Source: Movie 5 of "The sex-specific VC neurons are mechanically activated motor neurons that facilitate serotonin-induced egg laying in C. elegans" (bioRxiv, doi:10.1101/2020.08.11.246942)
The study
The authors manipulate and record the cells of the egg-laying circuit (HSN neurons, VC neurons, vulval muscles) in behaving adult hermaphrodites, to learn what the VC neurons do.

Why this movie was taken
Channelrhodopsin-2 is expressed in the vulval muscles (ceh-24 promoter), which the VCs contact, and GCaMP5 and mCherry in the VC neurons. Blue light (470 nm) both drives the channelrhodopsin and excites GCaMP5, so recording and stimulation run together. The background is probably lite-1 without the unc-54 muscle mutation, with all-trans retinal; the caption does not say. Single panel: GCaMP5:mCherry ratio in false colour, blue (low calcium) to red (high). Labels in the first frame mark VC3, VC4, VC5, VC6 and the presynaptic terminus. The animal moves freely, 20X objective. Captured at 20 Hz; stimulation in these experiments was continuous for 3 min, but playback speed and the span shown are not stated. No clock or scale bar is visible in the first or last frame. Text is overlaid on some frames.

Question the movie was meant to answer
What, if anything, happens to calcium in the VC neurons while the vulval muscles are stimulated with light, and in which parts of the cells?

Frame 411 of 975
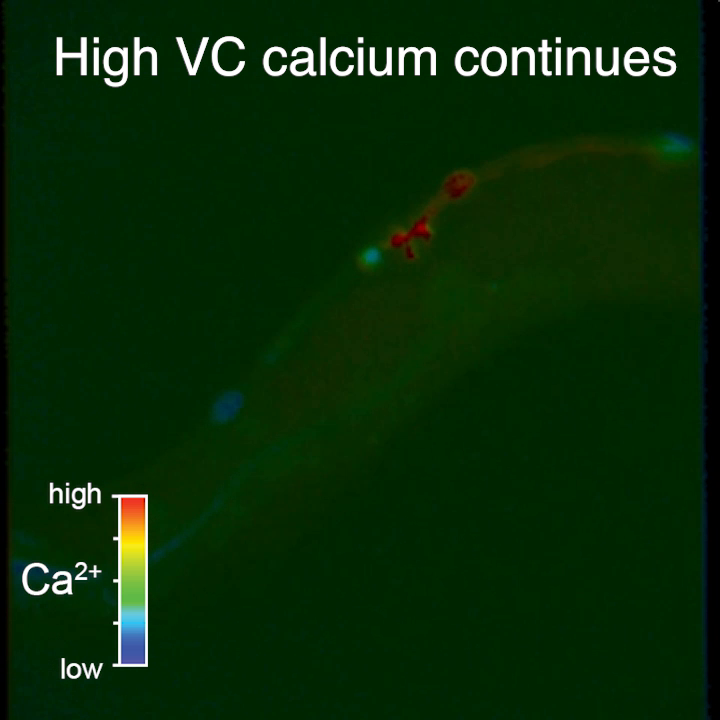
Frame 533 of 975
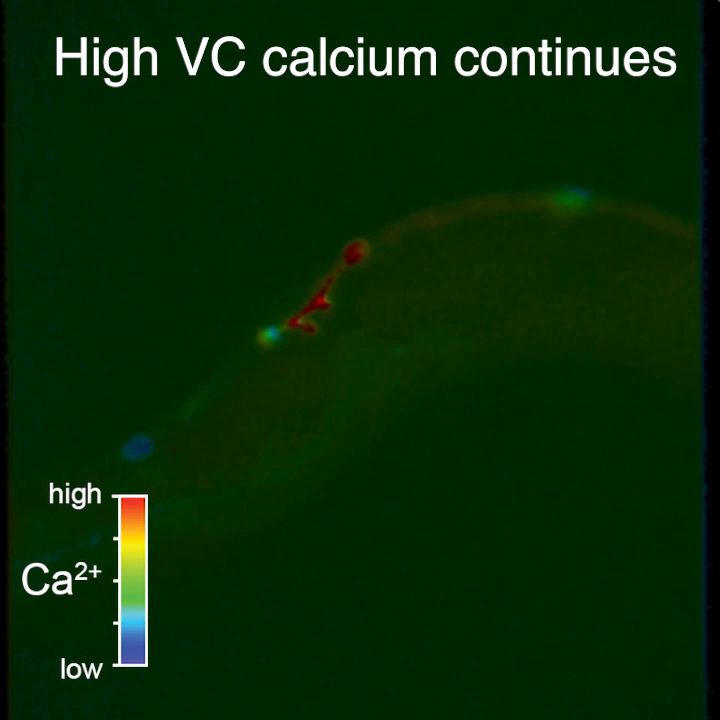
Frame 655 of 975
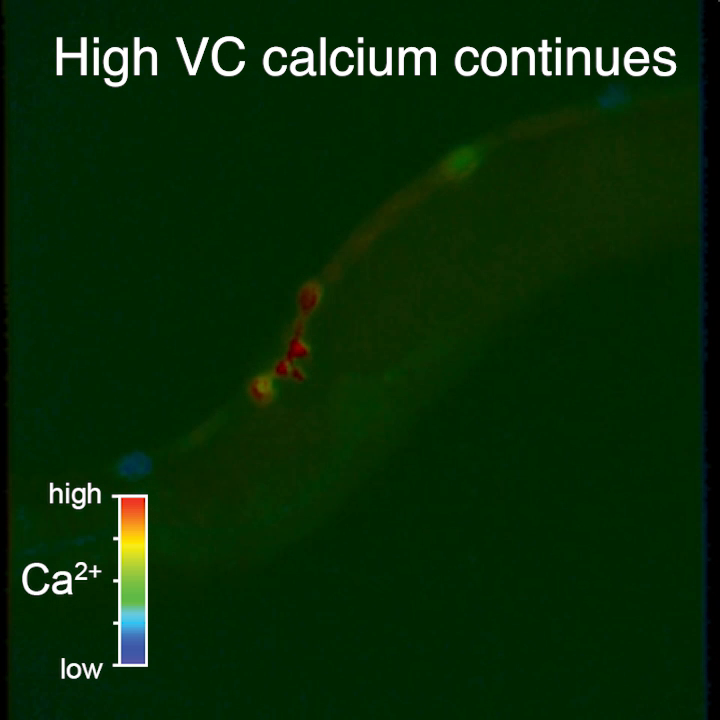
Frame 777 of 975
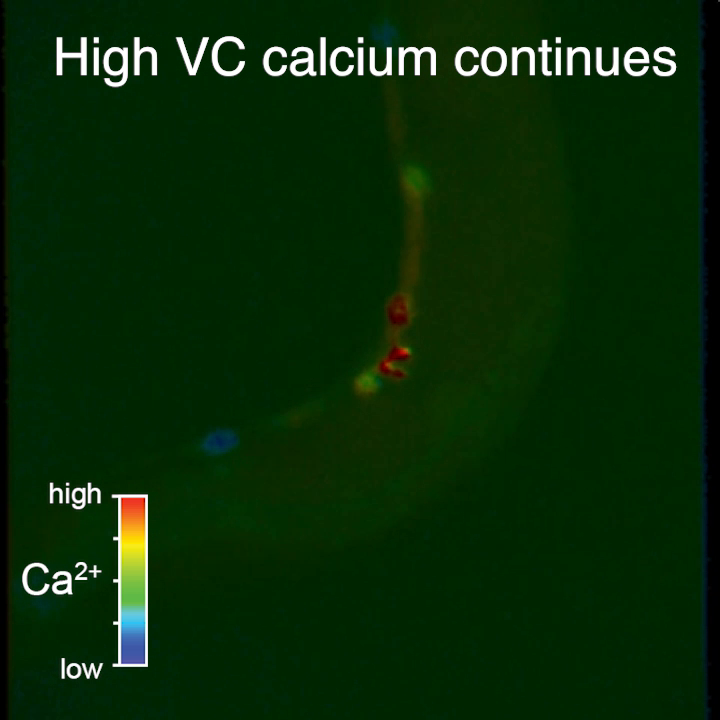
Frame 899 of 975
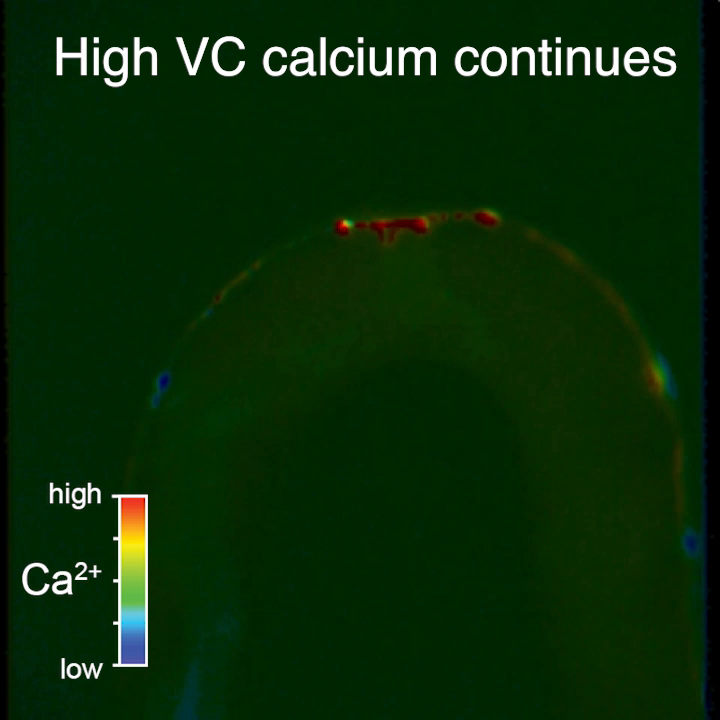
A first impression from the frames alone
VC5 soma is recruited late, abruptly and transiently, long after the adjacent terminus saturated. Seen: VC5 stays low to mid-low for hundreds of frames (still low with a warmer edge at 533) while the touching endings are at the top of the scale. By 557 the whole soma is near the top. It then subsides slowly through 655, 696 and 752 to a mid or low split soma by 808-835. VC4 instead climbed gradually and stayed high. Inference: the soma may have a regenerative or threshold calcium mechanism, or receive a new input, and is not passively following its endings. Two neurons of one class under the same drive therefore show different dynamics. The jump comes as VC4 and VC5 move apart, but a similar separation at the first eggs gave no jump, so stretch alone is a weak explanation. A second rise at about 885-960 is less secure because the soma is split into high and low sides.

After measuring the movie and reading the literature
One egg-laying neuron's cell body lights up late
In one worm whose vulval muscles were driven continuously with light, the cell body labelled VC5 stayed at low to middling calcium for about 15 seconds while the adjoining nerve endings were at the top of the scale, then rose to the top within about half a second and faded over roughly the next 10 seconds; what triggered it is not settled.

What cannot be tested comes first. The movie holds only a false-colour ratio, so the decisive check, a step in raw GCaMP5 without loss of mCherry, is not possible; nor are other animals under this stimulation. Everything below is one late step in one soma of one animal.

The VC neurons contact the muscles that open the vulva. With those muscles driven by light, the soma labelled VC5 sat at a displayed score near 0.4 until frame 537, then reached 0.95 by 557, 10-90% in about 12 frames. It faded through 0.81 (655) and 0.62 (753) to about 0.5 (837). VC4 climbed over about 100 frames from light onset and stayed mostly high. If playback is real time, as frame cadence suggests, the step came about 15 s in and took about 0.4 s.

The step survives the artefact tests. Focus softened, but 70 of 70 earlier frames equally soft never exceeded 0.46. VC6 stayed blue, background was constant and no splice was found. Two-coloured soma edges are mostly fixed camera misregistration, which weakens the second rise near 871-891 but not the fully red soma at 553-565.

The reader's account needs one correction: VC5 was not silent before. It rose partially, to about 0.4, with the first eggs, then fell back.

Cause is open. The three large VC5 rises (3 of 3) go with the three widest VC4-VC5 separations, 126, 132 and 146 px, so stretch should not be dismissed as it was. But the evidence is thin. One of the three is light onset. Cut-offs were chosen afterwards, and looser ones add small rises without stretch. The all-frame correlation is p=0.054; without the step there is none (r=-0.16, p=0.88); two local stretch measures are not significant; lag gives no order. Similar separation at 105 gave a smaller response. I put stretch as trigger at about 40%. A regenerative event or new input is untested.

The source paper calls VC calcium immediate and sustained. Fig 7E pictures unequal somata at 5 s; 7G-H end at 5 s, and 7F spikes cannot be assigned to cells. Its VC4/VC5 labels appear to conflict with Movie 5's, so 'VC5' is Movie 5's label. Movie 1 also shows unequal somata, there with VC4 lagging, but no late step. Collins 2016 already reports stronger VC calcium in endings, deformation and body-bend phasing.

Verdict: a real detail I did not find described, cause unproven; probably a new case of known VC compartmentalisation and mechanical drive. Per-soma raw traces across the authors' animals would decide it.

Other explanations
1. Intrinsic regenerative or threshold event in the VC5 soma, after baseline crept from 0.21 to 0.41. For: about 0.4 s rise after about 15 s, slow fall. Against: scale is clipped and linearity unknown, so steepness in true calcium is unknown; n=1. About 25%; compatible with a stretch trigger. Untested.

2. New synaptic or locomotor-phase input. For: the step comes when the ventral side is convex; Collins 2016 report VC transients phased with body bends. Against: similar postures near 140, 289 and 419 gave no step. About 20%; untested.

3. Passive spread from the saturated endings or VC4. Against: endings were red about 450 frames without effect, and VC5 then became as red as they were, as a separate ring. About 8%.

4. Artefact (focus, misregistration, overlap, splice, mCherry loss). Against: 70 of 70 matched soft frames, refocused frames, VC6, smooth onset. Not closed: raw channels missing. About 7% for the step; higher for the second rise.

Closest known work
Nearest opened: source preprint 10.1101/2020.08.11.246942, same preparation; VC calcium follows vulval muscle contraction, dependent on myosin. No per-soma timing or late event in the parts read.

PMC5142809, Collins 2016 eLife (opened): VC transients strongest in varicosities and processes but visible in all six somata, especially VC4 and VC5; contractions deform the VCs; transients phased with body bends. No sustained muscle drive or delayed soma step in the parts read.

PMC7704255 (opened at keywords): notes all-or-none action potentials in AWA and plateau potentials in ASE and RMD; precedent for regenerative events, not VC.

Left as new: one soma, in one animal, staying low about 15 s beside saturated endings and then rising fast and transiently. Two searches for follow-up work on mechanosensory feedback and two for the published version did not return them, so a later report is possible.

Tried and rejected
Splice; matched focus and refocus; brightness, VC6 and background; split direction, showing misregistration. Egg leaving at 541-571: none discernible, but eggs are hard to see. Stretch tests that failed: extent of endings (p 0.12-0.85; 47 px at the step but 40-41 px at 251 and 675 without rises), VC5-endings gap (p 0.06-0.54), separation without the step (p 0.88), lag order (flat), all-frame correlation (p 0.054). Stretch in VC4: no relation (r -0.08 to -0.34). Not run: raw channels, mutants, body curvature separated from stretch, frames 947-975. A folder other4 in a listing was not opened by me or used.

